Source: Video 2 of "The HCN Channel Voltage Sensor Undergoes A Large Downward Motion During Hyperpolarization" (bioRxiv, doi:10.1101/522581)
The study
The authors express sea urchin HCN (spHCN) ion channels in Xenopus oocytes and use patch-clamp fluorometry, which records current and fluorescence together from an excised inside-out membrane patch in a pipette. They ask whether and how the S4 voltage-sensor helix rearranges when membrane voltage is made more negative.

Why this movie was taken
A small fluorescent amino acid, L-Anap, replaces tryptophan 355 (W355Anap) in S4. Anap is sensitive to its local environment, so its brightness can report changes around that site. The channels also carry a C-terminal YFP. Single panel, widefield epifluorescence, shown in cyan (taken to be the Anap signal; no channel label in the frames seen). The bath contains 1 mM cAMP. A bar at upper left marks a two-second pulse to -100 mV; it is absent from the first and last frames. 16 frames; camera exposure is 200 ms, but the frame interval is not stated and no clock is printed. Scale bar (lower left) 15 µm.

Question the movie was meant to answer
Does the fluorescence of channels labelled at this site change during the voltage pulse, and if so how, where in the image, and does it return afterwards?

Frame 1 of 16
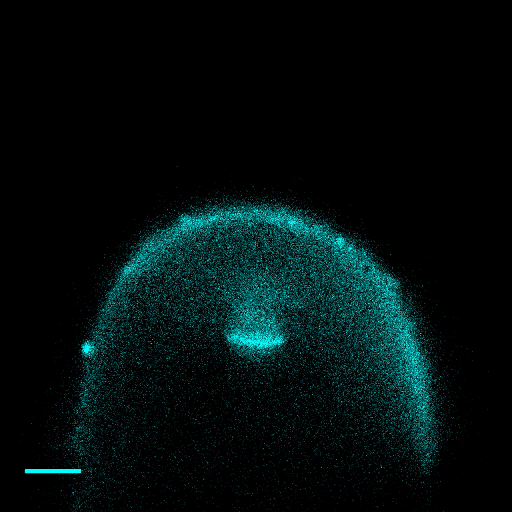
The spHCN channels sit in a patch of oocyte membrane sealed across a glass pipette, seen here as the bright, slightly bowed band about 15 µm wide. Each channel is a tetramer, and every subunit has its own voltage sensor, whose positively charged S4 helix senses the electric field across the membrane. HCN channels are unusual in opening when the voltage becomes more negative; earlier work on this family shows S4 moving inward as they activate. In an inside-out patch the cytoplasmic face meets the bath, so cAMP reaches the channels' binding domains directly; in spHCN it is known to prevent the inactivation that otherwise cuts the current.

Anap at position 355 rides on S4, so a change in its surroundings, such as water, lipid or a nearby quenching side chain, could change its brightness without any channel entering or leaving the patch.

No pulse bar is present, so this is the baseline, with sensors presumably in their resting, outward position and pores mostly closed, although the holding voltage is not given. The surrounding arc is probably the pipette glass with adhering fluorescent material. If it lies outside the controlled voltage, it should stay steady while the band responds, making it a useful internal comparison.

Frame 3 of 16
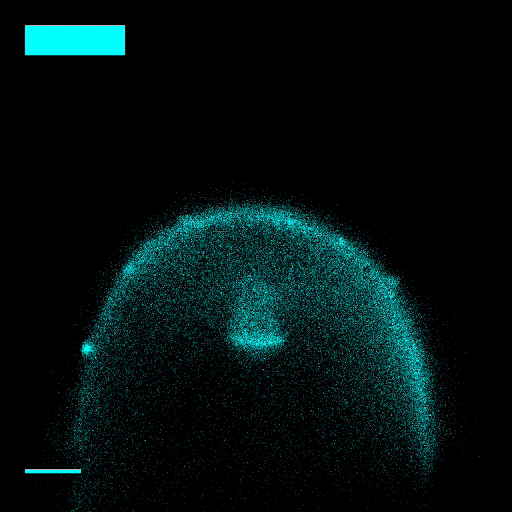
The spHCN channels are now under hyperpolarization, and the Anap signal from the patch is falling. In the first pulse frame the membrane band is only about 6% below baseline; in the next it is about 18% below, while the surrounding arc has lost only 1 to 2%. A general loss of illumination or simple bleaching is therefore unlikely. The simplest reading is that the S4 helices are being driven inward, carrying residue 355 into surroundings where Anap fluoresces less, perhaps more exposed to water or closer to a quenching group. The small first step need not mean slow sensors: the voltage may have changed partway through that 200 ms exposure.

Movement of the membrane is a weaker explanation. The band stays within about 0.2 µm of where it was and keeps its thickness, and the signal summed over the band and its edges falls too, so Anap light has not merely been spread out of the band. The haze on the tip side, probably membrane along the glass, dims less than the band. A focus change cannot be fully excluded from two frames. Recovery of the band when the pulse ends would favour a reversible voltage-sensor movement over bleaching.

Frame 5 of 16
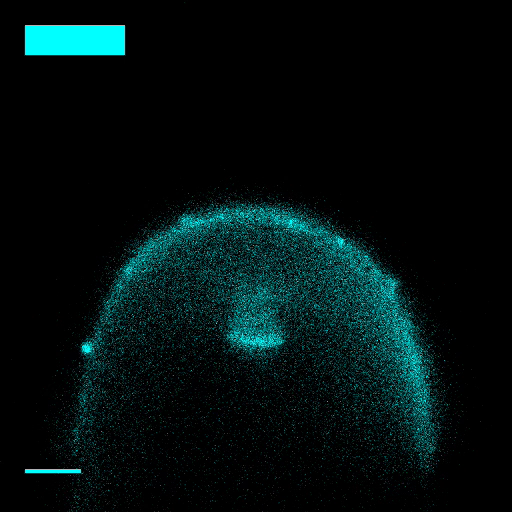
The S4 sensors appear to be holding their new position: with the patch still at -100 mV, Anap in the membrane band stays about a fifth below baseline, with little further drop beyond frame-to-frame noise. Most of the change therefore came within the first two or three pulse frames. That suits voltage sensors that move quickly and then remain held by the field, probably with most S4 helices already inward and residue 355 in its less fluorescent surroundings.

The surrounding arc is not perfectly steady: it is now 2 to 5% below baseline, probably from bleaching of fluorescent material under continuous illumination. A loss that slow and that small cannot account for the early drop in the patch, but it will add to any later decline and must be allowed for when judging recovery.

The band keeps its place and thickness, and the haze on its tip side shows no change in extent that stands out from noise. Nothing here suggests that the membrane itself is moving.

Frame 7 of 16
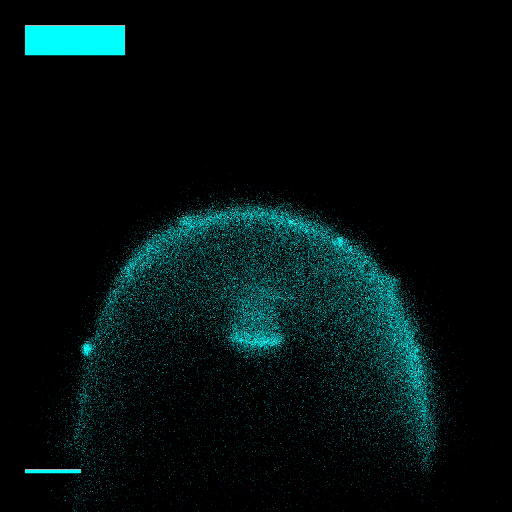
The S4 sensors still appear to be held in their hyperpolarized position. With the pulse on, Anap in the membrane band stays about 21% below baseline, and the small differences are no larger than frame-to-frame noise. The surrounding arc has lost 3 to 5%, so a little of the patch's deficit is probably slow bleaching, but most of it is not. No early recovery is visible.

A steady average does not require every helix to be fixed: individual sensors could still move in and out, provided the field keeps the balance between positions constant. The plateau also says little about the pores. In spHCN without cyclic nucleotide, channels largely inactivate even though S4 still moves inward (PMC8121817), so the current, not Anap brightness, would show whether cAMP is keeping channels open.

The band keeps its place and width, which gives no sign of a new membrane movement. Reversibility remains untested until the pulse ends.

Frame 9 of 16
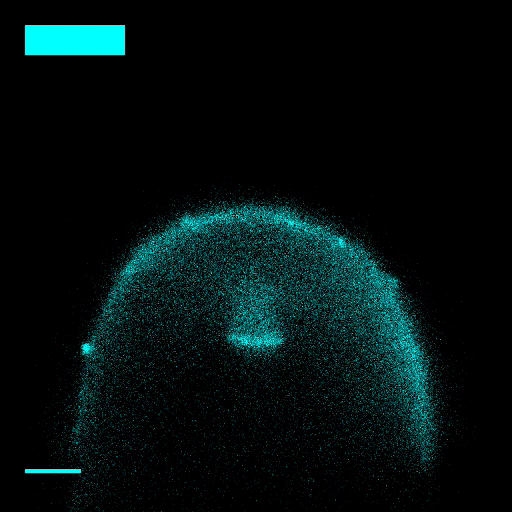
The S4 sensors show no visible new rearrangement. With the -100 mV pulse still on, Anap in the membrane band is 23 to 24% below baseline, slightly lower than earlier in the plateau, but the surrounding arc has faded in step and is now 5 to 7% down. The slow extra loss is therefore best read as bleaching shared by the whole field, and the part that belongs to the patch has stayed near a fifth. The sensors are probably still held inward by the field.

The longer plateau now bears on slower sensor behaviour. In spHCN, earlier work describes a mode shift, in which prolonged hyperpolarization stabilises the activated sensors and delays their return. Once the shared fading is allowed for, no second, slow phase of dimming or brightening stands out, so if such a change is under way, either residue 355 does not sense it or it is too small to see above the noise. The speed of any recovery after the pulse would be more informative.

The band keeps its position and thickness, and the haze on its tip side shows no new change beyond noise.

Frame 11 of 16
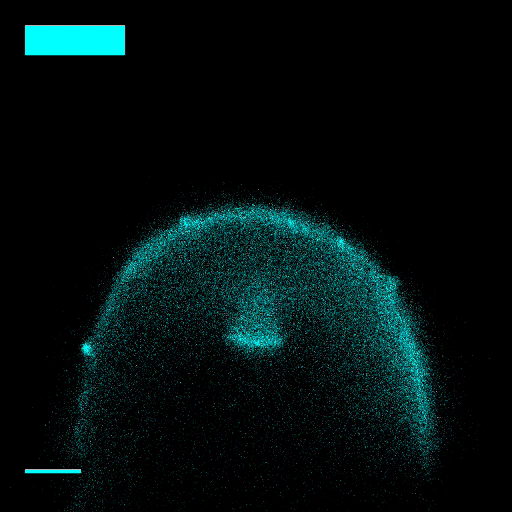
The S4 sensors show no clear new rearrangement: under the maintained -100 mV, Anap in the membrane band stays near its reduced level, with no recovery beyond frame-to-frame noise. The band is now about 25 to 27% below its starting brightness, its lowest so far, but the surrounding arc has faded by about 8%, so roughly a fifth remains as the patch's own response. Residue 355 therefore probably remains, on average, in the surroundings it reached early in the pulse, while slow bleaching accounts for the further drift.

The membrane shows no matching change. The band keeps its position to within about 0.2 µm and is no thicker than before, and the signal summed across the band and its edges is reduced to a similar degree as the band alone. A tilt, bowing or focus drift would mainly spread the same Anap light over a deeper strip and leave that sum nearly unchanged. This weakens, but does not exclude, membrane movement as the cause of the early drop.

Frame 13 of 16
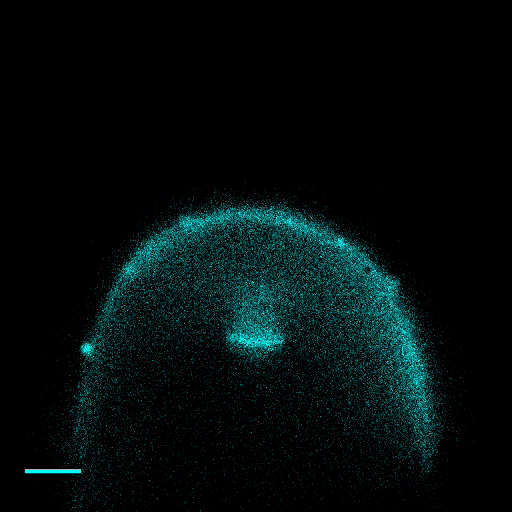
The S4 sensors appear to be returning toward their resting, outward position as the pulse ends. Anap in the membrane band may already rise a little in the last frame that carries the pulse bar, and in the first frame without it the band is clearly brighter, about 16% below its starting level instead of 25%, while the surrounding arc shows no matching rise. Residue 355 is probably regaining the surroundings where Anap fluoresces more. Bleached Anap would not recover this way, so bleaching fails as the main explanation for the dimming.

Eleven frames carried the bar for a two-second pulse, which implies about 0.2 s per frame, close to the exposure time. The first and last of them probably straddle the voltage steps, which would explain why the first showed only a small drop and the last a small rise. More than half of the patch's own loss has returned by the first frame after the pulse, so most sensors need only a few tenths of a second.

The diffuse signal on both sides of the band brightens as well, and the band has neither moved nor thinned. Sharper focus alone would not be expected to do that, although a membrane shift is not excluded.

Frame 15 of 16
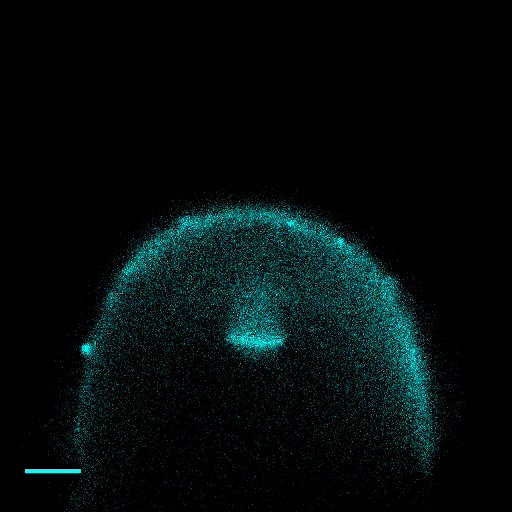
The S4 sensors appear to have completed nearly all of their return: Anap in the membrane band rises further and then levels off, staying brighter than during the pulse through three successive post-pulse frames. It is still about 12% dimmer than at the start, but the surrounding arc, which never responded to voltage, has faded by about 11%. The remaining shortfall in the patch is therefore what bleaching alone would leave, and the voltage-dependent loss has reversed to within a few percent.

This strengthens a reversible, voltage-driven change around residue 355, probably S4 moving back outward, over bleaching. A membrane shift that also reverses with voltage is not ruled out, but the band has kept its place and thickness throughout.

At about 0.2 s per frame, recovery is essentially complete within roughly 0.4 s of the pulse ending. No large slow phase remains, so if a two-second pulse produced a mode shift, it either delayed only a small fraction of the sensors or delayed them by less than this. Whether the pores have closed needs the current.

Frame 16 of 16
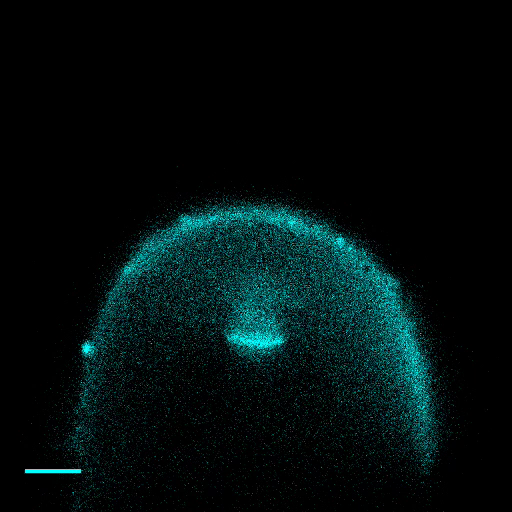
The S4 sensors show nothing new here, because this last frame is not a new observation: it repeats frame 1 down to the fine speckle, in the patch and in the arc alike. Its brighter band is the baseline seen again, and even the bleached arc is back at its starting level, which real recovery of the sensors could not do. The movie's evidence on recovery therefore ends with the frame before.

Across the real frames, Anap at residue 355 dims early at -100 mV, stays about a fifth low apart from slow bleaching, and brightens again within a few tenths of a second afterwards, mainly at the patch. The best explanation is a reversible S4 rearrangement that changes residue 355's surroundings, probably inward and then back outward. Brightness alone gives neither direction nor distance, nor the cause of quenching. The C-terminal YFP on the same channels could test for membrane movement: a real S4 signal should leave it largely unchanged.

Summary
SpHCN channels open when the membrane becomes more negative. Each subunit's charged S4 helix senses the field, and earlier work shows it moving inward during activation, by about 10 Å in spHCN (PMC8121817). Anap at residue 355, near the intracellular end of S4, reports changes in that site's surroundings, while cAMP prevents the inactivation that would otherwise cut the current.

Eleven pulse frames spanning two seconds put frames about 0.2 s apart. At baseline (frame 1), Anap in the patch is bright. It falls about 6% in the first pulse frame (0.2 s) and 18% by 0.4 s, then stays low, drifting to 25 to 27% below baseline by about 2 s. The surrounding arc fades slowly throughout, about 8% by then, so the patch's own loss is close to a fifth. Recovery may begin in the last pulse frame (2.2 s), is clear in frame 13 (2.4 s) and levels off in frames 14 and 15. S4 probably moved inward, was held there by the field and returned.

Frame 16 repeats frame 1, including its fine speckle, so it is a copied baseline frame and not evidence of recovery.

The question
Yes. Anap at this site dims by about a fifth during the -100 mV pulse, mainly in the patch membrane: compare frame 1 with frames 5 and 9. The arc shows only slow, steady fading, as expected from bleaching, with no step at either end of the pulse. The signal returns afterwards: in frames 14 and 15 the patch is about 12% below its start and the arc about 11%, so once fading is allowed for, recovery is complete to within a few percent.

A reversible S4 rearrangement is the best explanation. The band does not move or thicken, and its summed signal falls, so a membrane or focus shift is unlikely though not excluded. In the authors' companion recording with Anap at residue 346, the same voltage makes the patch brighten by roughly 40 to 50%; opposite changes at two S4 sites suggest local surroundings rather than membrane movement. Brightness alone gives no direction, distance or quenching mechanism.

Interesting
First, recovery is nearly complete within about 0.4 s of the pulse ending, leaving little room for a large slow tail from mode shift. Confidence is moderate, because there is one baseline frame, slightly saturated in the brightest part of the patch, and the correction assumes that patch and arc bleach alike. Varied pulse lengths, longer post-pulse recording and a no-pulse control would test this.

Second, the response fades with distance from the patch. The band dims by about a fifth, the haze just on its tip side by about a tenth, and the haze nearer the tip shows no clear change tied to the pulse. That haze may be membrane along the glass that feels less of the field, with some blur from the band next to it. Confidence is low to moderate. Focal stacks, a membrane dye and simultaneous YFP would test this.

Third, most of the Anap signal remains throughout the plateau. Every S4 may be only partly quenched, or some signal may come from Anap that cannot respond, such as unincorporated Anap or protein off the voltage-controlled membrane. In a resting-state model, tryptophan 355 packs against a phenylalanine in S1, a contact thought to break when S4 moves down (PMC7078272), so Anap there may lose a similar neighbour; that is a guess. Confidence is high that signal remains, low on why. A fluorescence-voltage curve, Anap lifetimes and oocytes lacking the channel would help.

